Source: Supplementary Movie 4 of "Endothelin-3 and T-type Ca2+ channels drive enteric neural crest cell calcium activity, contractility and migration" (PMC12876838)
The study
The authors image enteric neural crest cells (ENCCs), the migrating cells that colonise the embryonic gut and form its nervous system, in mouse guts kept alive outside the embryo. They test how signalling molecules and ion channel drugs affect these cells.

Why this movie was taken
It is part of the tests of the receptor EDNRB, which binds the peptide endothelin-3 (EDN3). An E11.5 mouse gut, held in agarose, is treated with the EDNRB blocker BQ788 (10 µM, printed in the frame). ENCCs express the calcium sensor GCaMP6f (Ht-PA::Cre), shown in greyscale, brighter when calcium rises. The region is probably the ileo-cecal junction, but the frames do not say so. Spinning-disk microscope, x10 objective; the methods give 1 image per second as standard. The clock is in min:sec and reads 19:56 in the last frame. The file opens with a text card, and many frames are repeats. White arrowheads were added by the authors to mark cells of interest. No scale bar is visible in the frames supplied.

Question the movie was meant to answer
What do the calcium signal and the shape of ENCCs look like over time with BQ788?

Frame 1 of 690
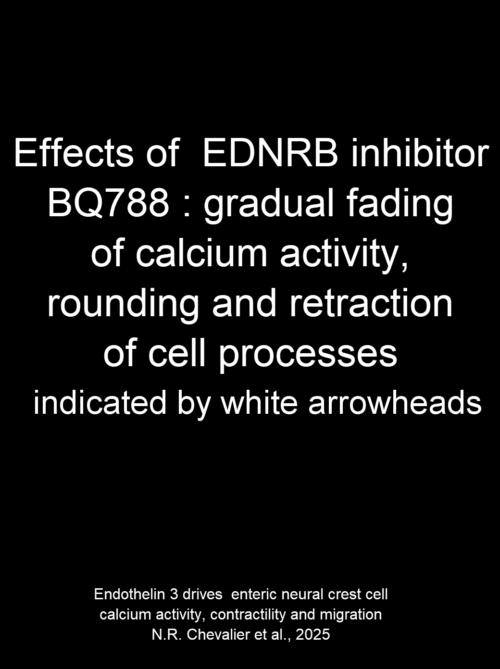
Enteric neural crest cells (ENCCs) are migrating progenitors that, at E11.5 in the mouse, are advancing through the mesenchyme of the midgut and hindgut to found the enteric nervous system. They travel as a loosely connected network, extending processes onto neighbours and matrix. They carry EDNRB, a G-protein-coupled receptor, while the surrounding mesenchyme makes its ligand EDN3, most strongly around the caecum. In other cells, EDNRB acts through Gq and phospholipase C: IP3 releases calcium from the endoplasmic reticulum, and Rho and myosin can be engaged alongside. Loss of EDN3 or EDNRB leaves the distal bowel without neurons, as in some forms of Hirschsprung disease.

BQ788 blocks EDNRB, so the experiment asks whether the gut's own EDN3 sustains calcium activity and elongated shape in these cells. GCaMP6f will report calcium, and because it fills the cytoplasm it also outlines the cells; a cell whose calcium falls may therefore seem to lose thin processes simply because they dim.

No cells are visible yet, so their starting state is unknown. The opening card gives only the authors' conclusion, that activity fades gradually while cells round up and retract processes, which the coming frames must test.

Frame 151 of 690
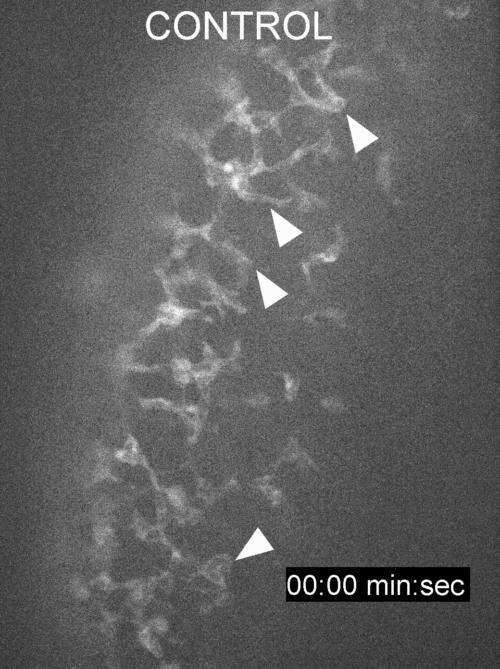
Before EDNRB is blocked, the ENCCs form an open, branching network: elongated cells link end to end around cell-free gaps, presumably filled by unlabelled mesenchyme. Most arrowheads point to slender processes or their ends along one side of this network, where a few separate cells also lie in the mesenchyme. In other work, ENCCs hold such chains together through N-cadherin and L1CAM and grip the matrix through integrins, while actin growth and myosin tension keep the processes extended. The gut's own EDN3 is probably acting on the cells here, though its contribution to this shape is still untested.

GCaMP6f is uneven, with a compact bright spot and bright cell bodies at a junction between several processes. These cells may have higher calcium, but overlapping cells or more sensor would look similar. At 00:00 one image cannot show calcium transients; it gives the starting shape against which retraction can be judged.

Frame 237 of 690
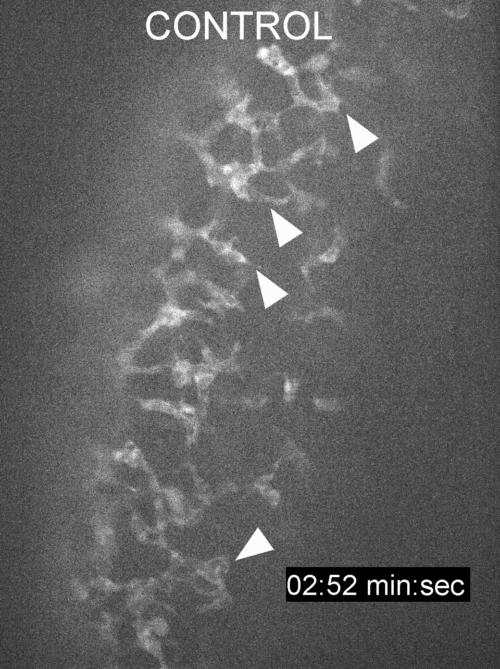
Under control conditions, individual ENCCs fire spontaneous calcium transients, about six per minute across the field and typically lasting 8–12 seconds. A cell at one end of the network fires near 00:12, 01:28 and 02:52, so it can recover and fire again, at intervals of roughly 80 seconds. One cell in the chain below the bright junction brightens by 00:28 and fades after 01:00, and the cell at the third arrowhead brightens along its length at 02:52. Firing is sometimes grouped: at 01:16 a strut between the first two arrowheads and two separate parts of the mesenchymal group are bright together. Most neighbours stay dim, arguing against one wave sweeping the network.

Each rise probably reflects IP3-driven release from the endoplasmic reticulum, followed by pumping back; EDN3 or ATP could trigger it, and purinergic receptors have been implicated in early ENCC transients (reported in PMC11363105).

The network's links and gaps persist, but one shape is already changing: the broad cell corner at the first arrowhead draws back slowly between 00:12 and 02:48. Some withdrawal is therefore normal turnover here, independent of any drug. The compact spot stays bright throughout, which suits overlapping cytoplasm or concentrated sensor.

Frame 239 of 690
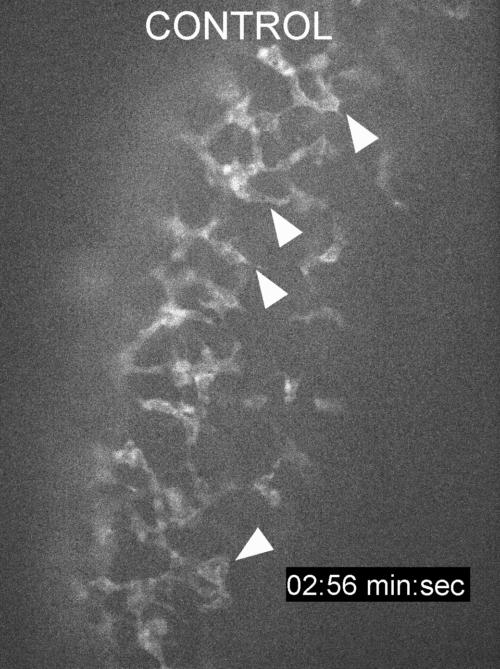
The ENCC at the third arrowhead is clearing the calcium it raised by 02:52. Over four seconds its GCaMP6f signal drops along the body and process, while neighbouring chains change little, so the fall belongs to this cell rather than to the whole field. The signal remains above background and is still strongest near the tip, so recovery may be incomplete. A fall this fast fits calcium being pumped back into the endoplasmic reticulum by SERCA and out across the plasma membrane, though the frames cannot separate these routes, and the sensor's own unbinding sets a limit on how fast a fall can appear.

The dimmed cell keeps its length and its place in the chain. Calcium can therefore fall for a few seconds without visible retraction, which gives a useful baseline: under BQ788, dimming alone should not be read as shape loss. Any shape response to lower calcium would probably take longer, because adhesions and actin must be remodelled.

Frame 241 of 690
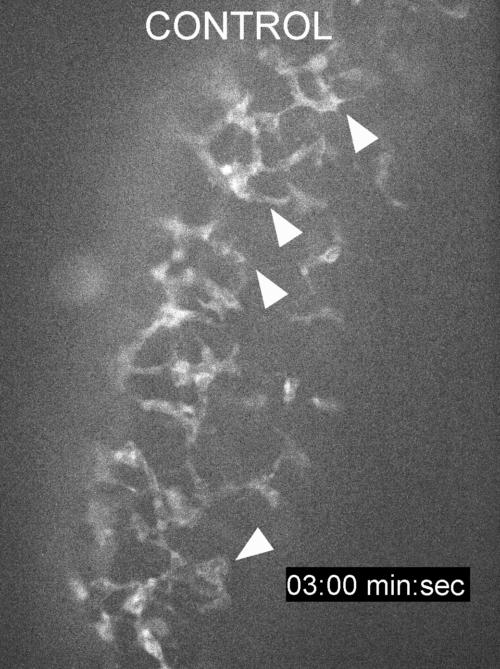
ENCCs in separate parts of the network fire or recover independently, but a field-wide brightening now lies on top of them. Between 02:56 and 03:00 nearly all cells brighten by about 7%, and cell-free background brightens almost as much, so this shared part is not evidence of a calcium wave through the network; an interruption or other disturbance of the recording is more likely. Local changes stand out well beyond it. Several cells beyond the fourth arrowhead brighten strongly, as does a group in the chain just below the third arrowhead. Against the general rise, the cell at the network's end beyond the first arrowhead and the third-arrowhead cell keep dimming, which shows true calcium clearance.

The earlier picture of neighbours mostly staying dim needs softening: small groups can brighten within the same few seconds. Shared exposure to EDN3 or ATP, or gap-junction coupling, could cause this, but so could chance. Because the grouped firing coincides with the field-wide step, a common disturbance of the gut is also possible. The blurred glow beside the network strengthens more than the background, probably a cell firing outside the focal plane. The main links and gaps persist.

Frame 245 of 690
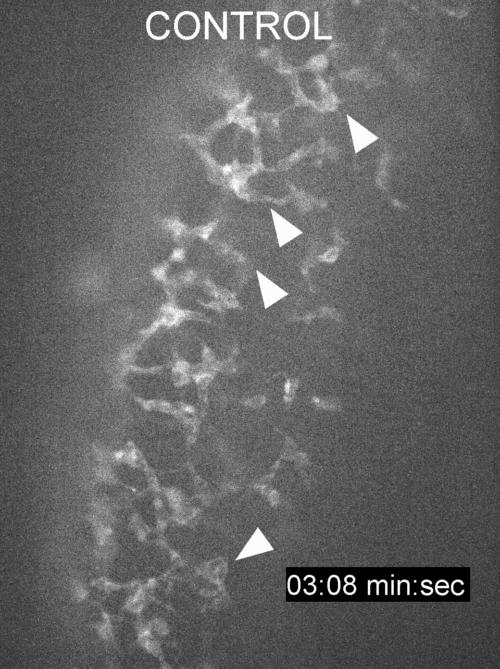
Several ENCCs that fired around 03:00 are already recovering. The cells beyond the fourth arrowhead lose much of their GCaMP6f signal by 03:08, so most of their transients lasted roughly ten seconds. The field-wide brightening is also subsiding, but it accounts for only a few percent; the fall in these cells is much larger, so they are clearing calcium, probably back into the endoplasmic reticulum and out of the cell. Their decline, like their rise, is loosely grouped. That fits a shared pulse of EDN3 or ATP, coupling between cells, or a common response to whatever disturbed the whole field at 03:00; the 4-second spacing cannot show whether one cell leads.

The blurred glow beside the network also fades, which supports its being a cell firing outside the focal plane. A second diffuse glow within a network gap weakens by 03:08, so some gaps I called cell-free may contain ENCCs at another depth.

Near the first arrowhead, a faint extension beyond the junction becomes hard to see. Dimming or a focus change could explain this as well as retraction; the main chains keep their layout.

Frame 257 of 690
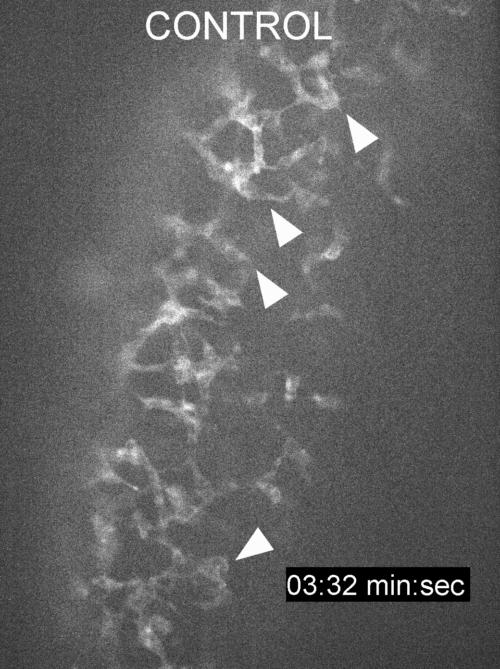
Calcium activity now passes, in sequence, through two touching parts of the ENCC network. A cell body at the corner of the loop between the first two arrowheads brightens from 03:12, stays bright to about 03:20 and is fading by 03:28. The slender bridge running from it to the compact-spot junction lights mainly as the body dims, peaks near 03:28 and is still bright at 03:32. At 01:16–01:20 this bridge fired while the corner body barely changed, so the two are probably separate cells rather than one cell and its process. Calcium or IP3 through gap junctions, or released ATP, could therefore have passed the signal on; independent firing also remains possible, and one pair cannot decide.

Elsewhere, a group in the middle of the network brightens at 03:20 and is dimmer by 03:24, and a thin process farther along peaks around then, so firing remains scattered. The loop and bridge keep their shape throughout, extending the control baseline of transients without visible retraction in this part of the network.

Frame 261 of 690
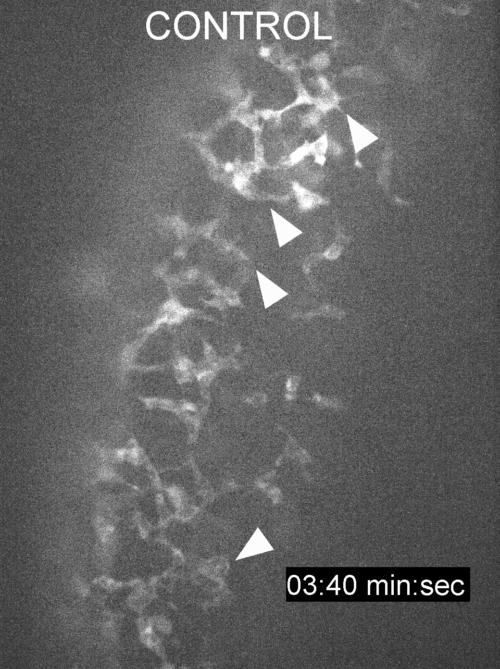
A local burst of calcium activity runs through the ENCCs between the first two arrowheads. By 03:36 an elongated cell inside this part of the network fires strongly along its body, while the bridge that lit earlier fades. At 03:40 that cell is still bright, and two more parts join: a neighbour beside the second arrowhead, and the thin link from the first-arrowhead junction toward the loop.

This could extend the sequence seen from 03:12, through gap junctions or released ATP. However, the whole gut slides slightly, by less than a cell's width, between 03:28 and 03:36, as if the sample were being handled. Mechanical stimulation, or new fluid reaching the gut, could then have set off the burst; pinching raises calcium in the older enteric nervous system (PMC11363105), though that is untested here. A cell at the network's end also brightens at 03:36, which fits a shared stimulus, but most of the network does not fire.

A small tip beyond the first arrowhead lights at 03:36, when the elongated cell fires, so it may belong to that cell. Growth in four seconds is unlikely, so dim processes can escape detection, which matters when judging retraction under BQ788.

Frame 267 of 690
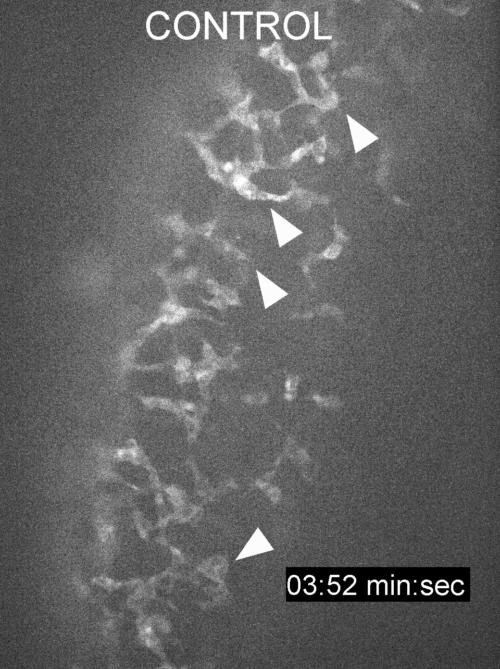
The calcium burst moves on within the ENCC cluster between the first two arrowheads: cells that fired first recover as touching parts take over. The cell beside the second arrowhead loses most of its GCaMP6f signal by 03:44. The strand joining it to the compact-spot junction brightens slightly at that time and strongly by 03:48, together with the arm on the junction's far side; both are still bright at 03:52. This order fits a signal passed between neighbours through gap junctions or ATP, but strand and arm rise together within one interval, so they may belong to one long cell or share a stimulus. Cells at the network's end also fire around 03:48, while the gut's sideways displacement is greatest, so a shared mechanical or chemical stimulus deserves equal weight.

The elongated cell stays bright until 03:48 and is fading by 03:52, a transient of roughly 12–16 seconds, longer than its neighbour's, so cells probably differ in calcium release or clearance. The small tip beyond the first arrowhead fades by 03:44, supporting brief calcium lighting rather than growth. Much of the rest of the network stays quiet, and the cluster keeps its links.

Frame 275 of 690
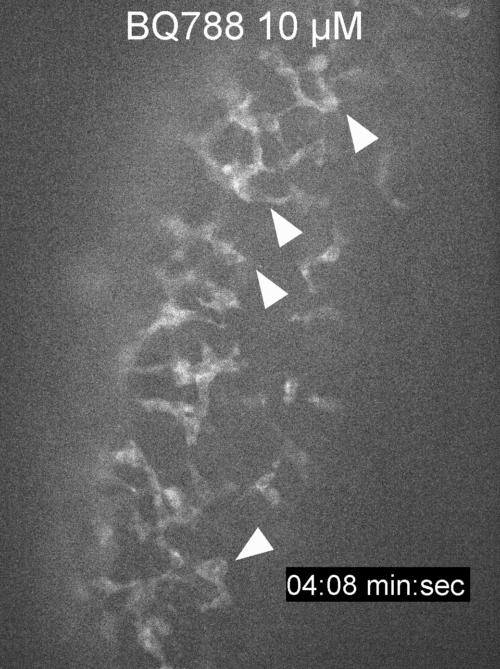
The calcium burst around the second arrowhead is winding down before the first frame labelled BQ788. The elongated ENCC inside that cluster has lost most of its GCaMP6f signal by 04:00. The strand at the arrowhead and the junction's far arm dim stepwise from 03:56 to 04:08. This decline starts under the control label and fits ordinary calcium clearance rather than EDNRB blockade. The gut, displaced since about 03:30, also slides back to its place by 04:08. If that movement came from adding the drug, exposure could have begun a little before the label, but BQ788 must still diffuse through agarose and tissue.

A separate ENCC in the mesenchyme beyond the third arrowhead has a bright body around 03:56. The kinked part beside it becomes clearer by 04:04–04:08, after the body fades; calcium spread is possible, but the returning tissue may simply have brought it into focus.

The links and gaps remain, but 04:08 is not a perfectly still baseline. The broad cell corner at the first arrowhead is narrower and farther from the arrowhead than at 00:12, so slow withdrawal there began before any labelled drug. The faded strand is still traceable, which suggests dimming rather than retraction.

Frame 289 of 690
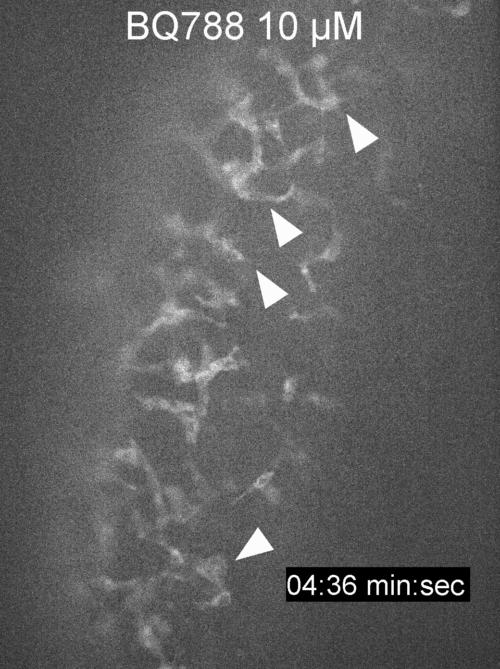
The ENCCs keep their chain layout through the first half minute of frames labelled BQ788, so EDNRB blockade has not yet produced clear rounding. In the chain above the fourth arrowhead, a bright cell body persists to 04:12 but is dim and diffuse by 04:20. At the same time, another ENCC in the mesenchyme, farther along toward the fourth arrowhead, shows a fine process pointing toward that chain, still sharp at 04:36, with a darker centre in its body that probably marks the nucleus, from which the sensor is largely excluded.

These changes coincide with sharpening of the strand at the second arrowhead and blurring elsewhere, so a focus shift could explain both the lost body and the revealed process; calcium clearance or real extension remain possible.

No strong new transient starts after 04:12, whereas control cells fired several times a minute. The lull could be an early effect of blocking EDN3, recovery after the burst, or partly the changed focus, and half a minute is too short to choose. BQ788 may still be diffusing through the agarose and tissue.

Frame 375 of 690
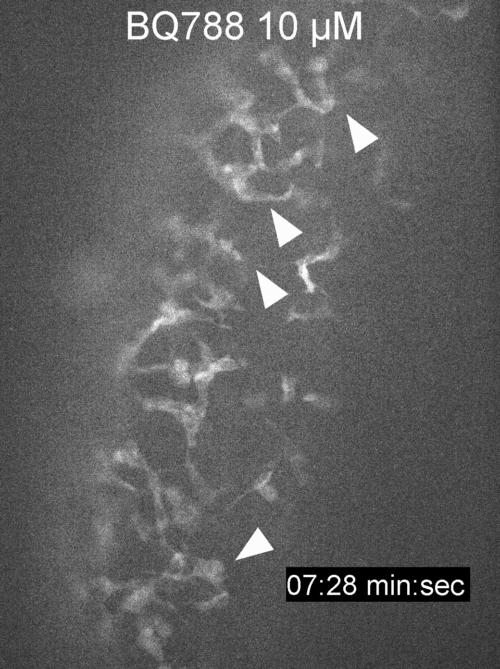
ENCCs fall quiet for about a minute after the BQ788 label, then fire strongly again, so any EDNRB blockade has not silenced them. No strong transient appears from 04:20 to 05:20. A cell in the middle chain then fires near 05:28 and again, more widely, at 05:52–06:00. Between the first two arrowheads, the elongated cell and the small tip beyond it fire together at 05:40, the neighbour beside the second arrowhead follows at 05:44, and the strand rises later, peaking at 06:00–06:04. That repeats the order of the 03:36–03:48 burst without the gut sliding again, so coupling or local ATP release looks more likely than handling alone. The shared timing of cell and tip also suggests the tip belongs to it.

In the mesenchyme beyond the third arrowhead, one cell body fires at 06:00 and a kinked part at 07:16–07:36, probably a neighbouring cell. From 05:20 to 07:20 firing runs at about 4–5 transients per minute, only a little below control. Incomplete drug penetration or other inputs could explain this.

Most chains keep their shape, and the strand survives its transient. At the fourth arrowhead, however, an open, triangular cell outline fills in and becomes more compact by 07:00, which may be early rounding.

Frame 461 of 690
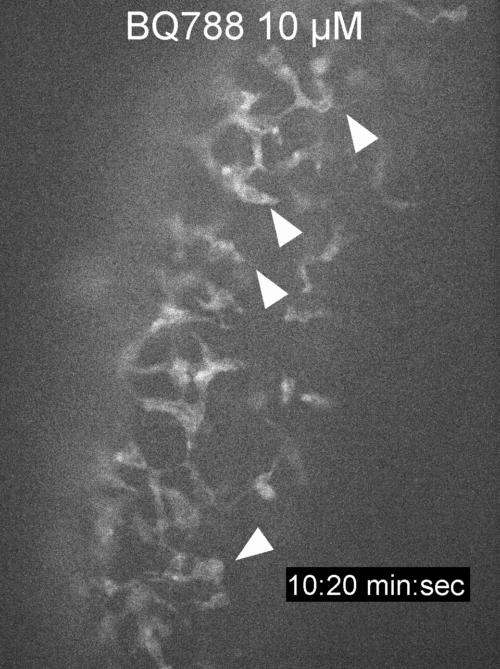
The ENCC process at the second arrowhead begins to withdraw, the clearest retraction so far under BQ788. Its upturned tip keeps its reach through 09:00 and when the strand fires strongly at 09:16–09:24. By 09:40 the tip has started back, and by 10:20 it is a blunter taper, thicker toward the junction. Its base stays bright, so dimming alone explains this poorly. The 09:16 transient could have helped trigger it, but the flare at 06:04 caused no retraction. In other work, EDN3 stabilises ENCC lamellipodia and β1-integrin adhesion, and BQ788 makes ENCCs round up (PMC5131347), so weaker adhesion with actomyosin pulling the process in is likely.

At the fourth arrowhead, the compacting cell gains a bright, rounded knob by 09:40, and the fine-process cell's body also rounds, though its process persists.

Calcium release still works: a loop strut and a mesenchymal cell body fire at 08:52, and the kinked part beside that body fires separately at 09:20, supporting two cells. The corner body of the loop fires at 10:16 without the strut, so these too are separate. Shape loss therefore begins before calcium activity stops. Because the first-arrowhead corner was already receding under control, normal turnover may contribute.

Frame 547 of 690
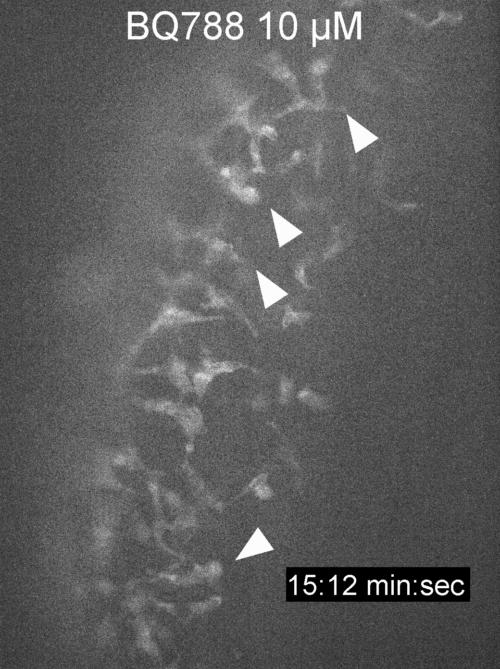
Under BQ788, several ENCCs are now becoming more compact, so the shape change no longer rests on one process. At the second arrowhead, withdrawal continues but slows: the process has lost over half its reach and is a rounded stump by about 12:44, and it is only slightly shorter at 15:12, with its base still bright. The process at the third arrowhead still tapers out at 12:36 but is clearly shorter at 15:12. The fourth-arrowhead cell keeps its rounded knob and has lost its link to the cell below. Weakened adhesion with myosin pulling processes in would fit. Not every process is lost: a thin one below the third arrowhead looks longer, and the fine-process cell still reaches the chain.

Calcium release persists. The fine-process cell's rounded body flashes at 11:24, one of the brightest events so far. A lower-network strut and a body near it stay high for about a minute, from 11:24–11:28 to 12:20 or later, far longer than control transients. This suggests shared input with prolonged release or slower clearance. Overall firing is nearer three transients per minute. The clock jumps from 12:56 to 15:00, so changes across that gap cannot be timed; dimming at 15:12 could include bleaching or focus drift.

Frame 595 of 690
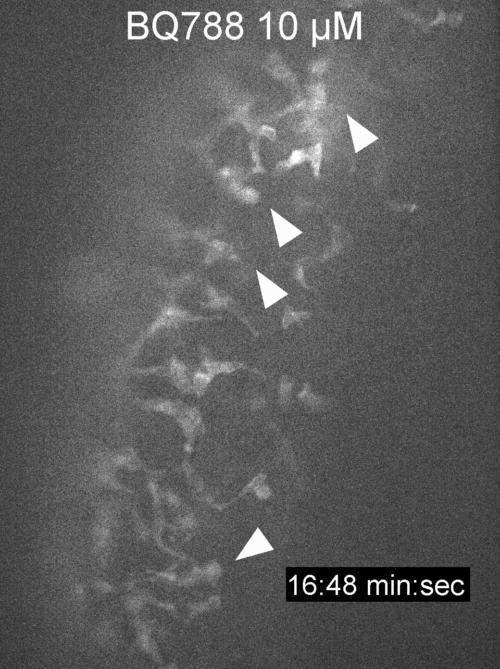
ENCCs more than twelve minutes into the BQ788 label still hold releasable calcium, so the compact cells have not lost their calcium machinery. After isolated, brief transients in two mesenchymal cells, one beyond the third arrowhead at 15:40–15:44 and a rounded one farther along at 16:16, a larger group fires between the first two arrowheads at 16:48. Strong firing is nonetheless sparse, about two transients per minute. Each single-cell transient fades within seconds, so clearance still works too. IP3-driven release by ATP or residual EDN3 signalling could explain this, as could calcium entry.

At 16:48 two faint pieces light together as one continuous branched shape, so they are one cell or close partners whose link had merely dimmed. By contrast, only the lower piece of the kinked mesenchymal structure fires at 15:44, so what I called a broken cell is more likely two cells.

The second-arrowhead stump stays rounded without further shortening. The third-arrowhead process is a short taper on a compact body, well below its reach at 12:36. The main chains persist. Retraction at the second arrowhead has probably finished, with no recovery during this interval.

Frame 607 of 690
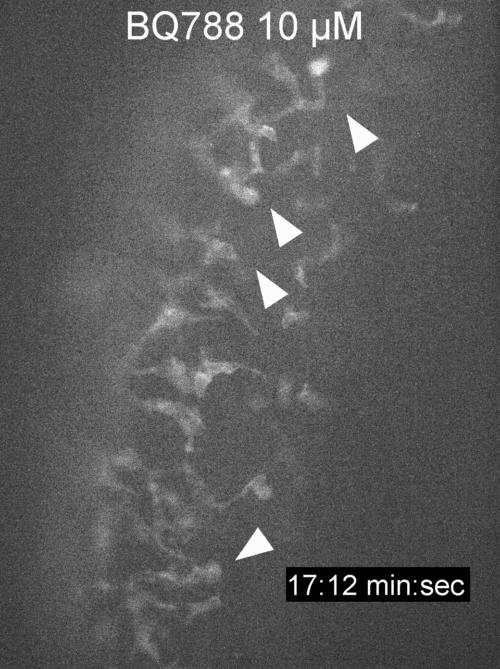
The ENCCs between the first two arrowheads clear one calcium transient as a rounded body next to them begins another, so release and recovery still work at about 17 minutes. The branched cell peaks near 16:52, falls steeply by 17:00 and is faint again by 17:04. That is at least 12 seconds, within the range of control transients, so BQ788 has not obviously slowed clearance by SERCA and plasma-membrane pumps in this cell. It reverts to faint pieces, supporting dimming rather than real breakage.

At the first-arrowhead junction, the stalk dims after 16:48, and the body at its end brightens from about 17:00 and stays strong to 17:12. Internal calcium spread or a signal from a neighbour could explain this order, as could independent firing.

A thin process from this junction toward the first arrowhead is visible from 16:52 to 17:00, then fades by 17:08. Like the brief tip at 03:36, it was probably lit by calcium, so an extension survived here late under BQ788, although fast retraction cannot be excluded. The second-arrowhead stump and main chains change little.

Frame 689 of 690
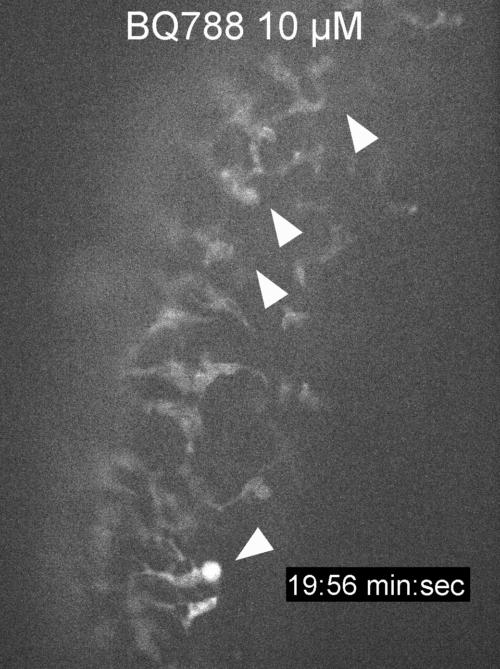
The ENCCs keep firing to the end, in strong but separate transients. After the rounded body at the first-arrowhead junction recovers by 17:20, a cell just below the fourth arrowhead flashes at 17:52, the fine-process cell lights with its whole process at 18:20, the loop strut at 18:20–18:32, the second-arrowhead stump and its junction at 18:48, and the lower piece of the kinked mesenchymal pair at 19:20. At 19:48 the cell below the fourth arrowhead fires again, and the rounded cell at the arrowhead follows by 19:52, so coupling or released ATP could link them; the lower cell's solo flash at 17:52 shows they are separate cells.

Strong transients now come about twice a minute, against about six under control, but the brightest are no weaker. That fits fewer triggers, as expected if EDN3 helps start IP3 release, with stores and clearance intact; loss of focus and bleaching could hide some weak events.

Rounded shape and firing coexist: the stump fires without regrowing, and the fourth-arrowhead body was blunt long before its transient. The third-arrowhead process continues to shorten until only a compact body remains. The main chains persist, dimmer. Without an untreated control over this time, neither change can be firmly assigned to EDNRB blockade.

